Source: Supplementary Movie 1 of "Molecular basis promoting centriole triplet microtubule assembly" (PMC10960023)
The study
The authors work in cultured human cells, mainly RPE-1, on how the unusual triplet microtubules of centrioles are built. They study the centriolar, ciliopathy-related protein HYLS1 and its relation to tubulin, by overexpressing or depleting these proteins and imaging the cells.

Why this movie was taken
It follows overexpressed HYLS1 and tubulin together in living cells, without fixation. RPE-1 cells stably express the beta-tubulin isotype TUBB fused to mNeonGreen (green) and were transfected with a plasmid for mScarlet-i-HYLS1 (magenta) 12 h before imaging began. Single merged panel; spinning disk confocal, 40x oil objective, z-stacks every 5 min. Imaging ran for 24 h; this file has 79 frames, about 6.5 h if each is one time point. Which part of the recording it covers is not stated, and no clock or scale bar is visible in the frames supplied. Whether each frame is a projection or a single plane is not stated.

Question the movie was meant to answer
How are HYLS1 and TUBB distributed in a HYLS1-overexpressing cell over time, and how do the two signals relate to each other?

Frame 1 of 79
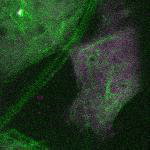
RPE-1 cells build their microtubules from alpha/beta-tubulin dimers, which exchange between a soluble cytoplasmic pool and polymer, while centrioles hold a small, very stable set of triplet microtubules. HYLS1 is a centriolar protein that normally works at that tiny structure. Overexpressing it floods the cytoplasm, so the movie can ask whether excess HYLS1 stays soluble, gathers into assemblies, and takes TUBB with it.

One cell here is clearly making mScarlet-i-HYLS1, and most of the protein is still spread through its cytoplasm, with no distinct HYLS1 filament or large aggregate. Its TUBB is also mostly diffuse, apart from a streak near the border facing its neighbour and a short, bright bar deeper in the cell. These are probably microtubule bundles, but the bar lacks a clear matching HYLS1 signal, and compression blocks make its shape unreliable. Small round gaps that exclude both proteins are probably vacuoles.

The neighbours show little HYLS1 and stronger TUBB, including fibrous tracts along a long cell edge. One holds a compact bright spot, possibly a centrosome. The transfected cell's weaker TUBB could reflect variable transgene expression or cell thickness, so it cannot yet be credited to HYLS1.

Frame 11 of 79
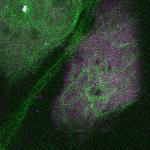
Over this interval, about 50 min if each frame is one time point, the transfected cell changes shape while its HYLS1 stays dispersed. The cell pushes its concave flank outward toward the neighbour and fills the notch there, as a motile RPE-1 cell does when actin-driven protrusion outpaces retraction. HYLS1 fills the new cytoplasm and shows no lasting filament or aggregate, so it is probably still mostly soluble or in assemblies too small to resolve.

TUBB gradually becomes stronger in the cell's interior, around a small dark gap that is probably a vacuole, while HYLS1 is relatively stronger toward the margins. This fits a denser central microtubule array but shows no selective recruitment of TUBB by HYLS1. The earlier bar and border streak are lost within a few frames, so neither was a lasting HYLS1-induced bundle.

The neighbour's compact spot persists and drifts only slightly. Its near-white signal suggests both proteins are present, supporting a centrosome, although a small aggregate or saturation remains possible.

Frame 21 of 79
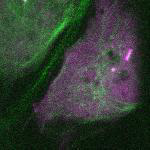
Two compact HYLS1 structures come into view in the transfected cell, and both already contain TUBB. Each first shows at the cell's far side, which ends at a straight edge that has not moved since frame 1 and is probably the limit of the imaged field rather than a cell margin. The spot appears there in frame 13 and shifts steadily inward. The short rod shows faintly in frames 18 and 19, then brightens as it moves clear of that edge. Their assembly was therefore probably not seen, and they may have formed earlier.

HYLS1 has become more available meanwhile: the cell's diffuse signal has risen by about half since frame 1, as expected while a recently transfected plasmid is being expressed. The rod stands out in TUBB as well as HYLS1 from frame 20, so tubulin is part of it from its first clear view. The spot has a somewhat higher TUBB share and may be a centrosome or a small mixed aggregate.

TUBB remains in the interior and in a bundle along the lower corner, away from the rod. A rounded TUBB-poor region beside that bundle, slightly richer in HYLS1, could be the nucleus. The cell keeps spreading toward its neighbour.

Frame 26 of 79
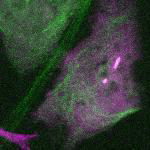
The HYLS1 rod behaves as a stable body that holds both HYLS1 and TUBB. Its length and orientation barely change, so any elongation is slow. Its TUBB signal rises in frame 24, falls back in the next frame and returns in frame 26, which looks more like fluctuation in focus or display than steady uptake of tubulin.

The spot brightens and briefly looks double. That would suit a centriole pair that has taken up HYLS1, but a small aggregate remains possible. Rod, spot and the rounded TUBB-poor region shift together, keeping nearly the same spacing, so they are probably carried along as the cell's interior repositions. A dark, rounded gap begins to show behind them, at the edge of the imaged field.

The cell extends its lower margin, where the TUBB bundle lies along a straighter edge, likely microtubules aligned with it. A second, strongly HYLS1-expressing cell pushes a process into the field, with little TUBB signal. High HYLS1 therefore does not by itself concentrate TUBB there, and the rod's TUBB signal is unlikely to be HYLS1 signal spilling over.

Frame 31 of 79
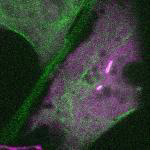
The pale spot is becoming a second HYLS1 body with a long axis: compact at first, it is clearly oblong by frame 29 and stays so, while the first rod lengthens only slightly. HYLS1 and TUBB may be adding along one axis, although a short rod tilting into the imaging plane would look the same. Its length, roughly a fifth of the width of the presumed nucleus, is probably too great for a normal centriole, so a mixed assembly, possibly seeded at a centrosome, now seems likelier than a simple centriole pair.

Both bodies remain enriched in TUBB throughout. Neither visibly drains the interior TUBB network, whose tracts rearrange around vacuole-like gaps.

Both bodies move toward the neighbour, and a dark, rounded hollow advances behind them from the edge of the imaged field. It is probably a cavity being carried into view with the cytoplasm, since a retracting margin would not be expected to keep pace with the rods. The upper neighbour withdraws, leaving a taut, concave edge lined with TUBB.

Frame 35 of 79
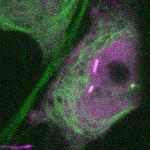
The transfected cell now shows a round cavity, completely ringed by HYLS1-containing cytoplasm from frame 32, as the hollow that was entering from the edge of the imaged field moves fully into view. Inside it HYLS1 and TUBB fall to only about a tenth to a fifth of the surrounding level, so it is probably a vacuole or a gap through the imaged depth.

Both HYLS1 bodies persist without clear elongation. The second turns until it lies nearly parallel to the first, and both shift toward the neighbour together with the cavity, suggesting they are carried or pushed by the changing cell interior. The first rod's TUBB signal does not strengthen, so tubulin is not visibly accumulating further.

TUBB instead sharpens into curved tracts around the TUBB-poor territory, probably microtubules skirting the nucleus, which the cavity may be indenting. The rods sit at that territory's edge, outside the brightest tracts. Beside the cavity a TUBB-rich spot, first seen at the field edge around frame 31, moves in and grows brighter. It could be the centrosome, which would weaken a centrosomal origin for the second rod, but a small aggregate is possible.

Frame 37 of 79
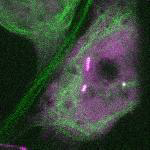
The transfected cell now has a stronger centrosome candidate. The TUBB-rich spot beside the cavity becomes compact and nearly white, suggesting HYLS1 together with TUBB, and a TUBB streak runs from it away from the cavity. A centrosome anchoring microtubules would look like this, although a one-sided streak could also belong to a mixed aggregate, and saturation could whiten the spot. This further weakens a centrosomal origin for the second rod, unless its centrioles have separated.

Both HYLS1 rods keep their length and roughly their spacing, with no clear further TUBB gain. They shift toward the neighbour along with the spot and cavity, so the cell is probably repositioning its interior as a whole.

The TUBB-poor territory now looks like two lobes, separated by TUBB-containing cytoplasm between the spot and second rod. My reading of it as one nucleus is therefore less secure: the nucleus could be lobed or indented, or only one lobe.

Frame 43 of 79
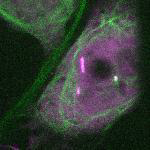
The two HYLS1 rods now line up almost end to end along the neighbour-facing edge of the TUBB-poor territory. The first rod lengthens by about a tenth, and the gain builds gradually as it rotates, so HYLS1 and TUBB could be adding slowly to its ends, or a tilted rod could be swinging into the imaging plane. The second turns parallel to it without clear growth, and neither core gains TUBB.

That territory has become continuous again as the TUBB-containing strip dividing it fades, so I favour one nucleus, previously indented or overlain by cytoplasm, over two separate lobes. HYLS1 is now about as strong inside it as outside, while TUBB is roughly 40% weaker. If it is the nucleus, diffuse HYLS1 enters it freely; tagged wild-type HYLS1 shuttles between nucleus and cytoplasm in other human cells (PMC2686686). TUBB tracts sharpen into a long arc just outside it, running past the rods without visibly ending on them. These microtubules or the nuclear surface may be orienting the rods, though shared boundary shape could explain it.

The centrosome candidate stays bright beside the cavity, but its streak shortens and changes direction, so stable microtubule anchoring is unproven. The cell's lower corner retracts, then spreads again.

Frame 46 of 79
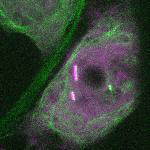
The two HYLS1 rods persist as stiff, long-lived bodies and draw somewhat closer end to end. The gap between them narrows by about a quarter, more than their slight lengthening accounts for, so movement of the cell interior explains most of it. The second rod rocks a little, while both rods, the cavity and the centrosome candidate shift together toward the cell's lower end, which spreads outward.

TUBB looks stronger in the rods: the second's core turns paler in frames 45 and 46, and the first gains a pale flank in frame 46. More tubulin could be joining rods that already hold some, but the change is within their earlier fluctuation, and the one-sided flank could come from movement between channel exposures.

The centrosome candidate changes the opposite way, becoming relatively TUBB-rich and elongated, with a short tail. This may show its centrioles or attached microtubules in a new orientation, so its HYLS1 content is less certain. Microtubule tracts gather along the margin facing the neighbour, still bypassing the rods.

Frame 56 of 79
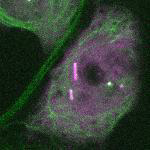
Both HYLS1 rods lengthen steadily over this interval, the first by about an eighth and the second by roughly a fifth. Their orientation hardly changes, so slow addition of HYLS1 with TUBB at their ends now seems likelier than a change in tilt. The first rod's pale flank fades, so the flank was probably a channel offset rather than tubulin joining. The second rod stays paler, consistent with a higher TUBB share.

The transfected cell also gains a third compact focus on the far side of the centrosome candidate from the cavity. Its HYLS1 is barely detectable around frames 49 to 51, then clear from frame 53, and its TUBB rises too, though it stays more HYLS1-rich than the TUBB-bright candidate beside it. It may be a new assembly nucleating, or a centriole or aggregate drifting into focus.

The centrosome candidate loses its tail and becomes round and near-white, suggesting renewed HYLS1 overlap or a turned centriole pair. TUBB tracts around the presumed nucleus become less distinct as the cell's lower corner spreads, without gathering on the rods.

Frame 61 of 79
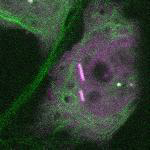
The transfected cell moves its interior away from its neighbour, carrying the two HYLS1 rods as rigid cargo. Both tilt gradually the same way, most clearly from frame 59, until they lie almost in line, while their lengths and the gap between them barely change. The dark cavity and the TUBB-bright spot shift in the same direction, so rotation or flow around the nucleus explains this better than assembly. Neither rod clearly gains TUBB.

The third HYLS1 focus has not become a rod. It stays compact, keeps its distance from the TUBB-bright spot and looks greyer as its TUBB share evens out with HYLS1. It dims by frame 61 as the pair moves toward the edge of the imaged field. Moving as a pair, the two could be separated centrioles, with small aggregates still possible.

A second, shallower dark patch sharpens beside the shorter rod, also within the TUBB-poor territory. It could be a nucleolus. The cavity, still nearly empty of both proteins, fits a vacuole or gap better, because dark patches in the neighbour's presumed nucleus keep most of their TUBB signal. A separate hole in the cytoplasm, ringed by TUBB, also resembles a vacuole skirted by microtubules.

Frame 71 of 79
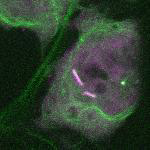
The transfected cell keeps turning its HYLS1 rods, perhaps by rotating its nucleus. The line joining the two dark patches swings the same way as the rods, which suits rotation. But the patches also draw about a third closer, and the larger one flattens into a crescent and partly fills, so the interior is deforming or tilting in depth as well. The TUBB-bright centrosome candidate barely moves, so the whole interior is not turning together.

The shorter rod turns much further than the longer one, leaving the pair bent along the territory's edge, so they are separate stiff bodies rather than one linked unit. They may lie on the nuclear surface or just inside it. The shorter rod looks slightly longer, but a change in tilt could explain that. The longer rod's core looks paler by frame 71, perhaps reflecting more TUBB, while the shorter's holds its share.

From frame 66, TUBB sharpens into a bundle around the lower edge of the presumed nucleus, then along its upper flank. These are probably microtubules caging the nucleus and perhaps pushing it; they do not visibly end on the rods. The third HYLS1 focus drifts to the edge of the imaged field and is lost there, so its fading need not mean disassembly.

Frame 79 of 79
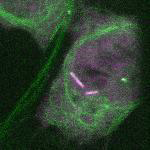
The transfected cell keeps turning its two HYLS1 rods the same way, but not by the same amount: the shorter passes through horizontal and ends slightly reversed in tilt, while the longer swings only a little. The shorter holds its length, whereas the longer gains about a tenth between frames 72 and 77, in both HYLS1 and TUBB. Its HYLS1 signal dims slightly over the same time, so a rod flattening into the imaging plane could explain this as well as growth. Both rods' cores stay pale but the shade fluctuates, so this supports TUBB being present more than steady accumulation.

TUBB loses its sharp bundle beneath the presumed nucleus from about frame 74, and TUBB-rich cytoplasm fills in below the shorter rod as the nucleus's lower lobe withdraws. Meanwhile the upper arc extends down past the longer rod, leaving a narrow gap. The perinuclear microtubules probably remodel around the rods, and their push could help reorient them.

Overall, HYLS1 rods last roughly 5 h, if each frame is one time point, while much HYLS1 stays diffuse and the microtubule network persists. TUBB is therefore held in the rods without being visibly depleted elsewhere.

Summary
RPE-1 cells exchange TUBB between soluble dimers and microtubules, while HYLS1 normally acts at centrioles. Here the overexpressed HYLS1 starts dispersed in the one clearly transfected cell (frame 1). At 5 min per frame, a compact spot comes into view by about 1 h (frame 13) and a short rod by about 1.5 h (frames 18 to 20). Both enter from the edge of the imaged field, so their birth was probably missed. The spot becomes a second rod by about 2.5 h (frame 31), and both last to the end, at about 6.5 h.

Both rods lengthen slowly, most clearly between frames 46 and 56: over the movie the first gains roughly half and the second about doubles. Slow addition of HYLS1 with TUBB fits this, although changing tilt could contribute. Both rods are enriched in TUBB from their first clear view. Diffuse HYLS1 rises by about two thirds to frame 34, then falls by about a quarter, through bleaching, incorporation into assemblies or turnover.

Microtubules meanwhile remodel around the presumed nucleus, skirting the rods, and the cell's interior shifts and probably rotates, turning the rods unequally from about 5 h. A separate TUBB-bright spot, probably the centrosome, persists from about 2.5 h.

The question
The movie answers this partly. HYLS1 occupies two pools: a diffuse one, later about equally strong in the TUBB-poor presumed nucleus and the cytoplasm (frames 43, 79), and long-lived rods (frames 20 to 79). TUBB lies mainly in cytoplasm and microtubules, where HYLS1 is not visibly enriched (frames 37, 79). The signals overlap in both rods, which stand out in TUBB from frame 20 on, and in the centrosome candidate (37, 56). A strongly HYLS1-expressing process of another cell shows little TUBB (frame 26), so simple signal spill-over is unlikely. HYLS1 thus appears to assemble with TUBB without visibly draining the network. Fluctuating shade, compression and the merged display prevent measuring TUBB content, and the order of arrival was not seen. One cell, without a control, cannot prove that HYLS1 recruits tubulin.

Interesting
First, the rods may lie inside the nucleus or on its surface. They sit within the microtubule arc, at the edge of TUBB-poor territory. Wild-type HYLS1 shuttles through the nucleus in other human cells (PMC2686686), so HYLS1 might carry tubulin there or trap it. Confidence is low; a DNA dye, a lamin marker and correlative electron microscopy would decide.

Second, only two rods are seen despite abundant diffuse HYLS1, both away from the centrosome candidate. Nucleation may be rare and independent of centrioles, with growth favoured on existing rods. Part of the cell lies outside the view, so others could be hidden. Confidence is low to moderate; imaging whole cells, centrin labelling, cells emptied of centrioles with centrinone, and HYLS1 dose series would test it.

Third, the rods pivot unequally as the line between two dark patches turns, while the centrosome candidate shifts little. Nuclear rotation may carry loosely held rods, since microtubule motors position nuclei in other human cells (PMC2850381). The larger patch, nearly empty of both proteins until it flattens, is more likely a vacuole than a nucleolus, so local deformation could also turn them. Confidence is low to moderate; dynein inhibition or nocodazole with a nuclear marker would test it, while checking that the rods survive.

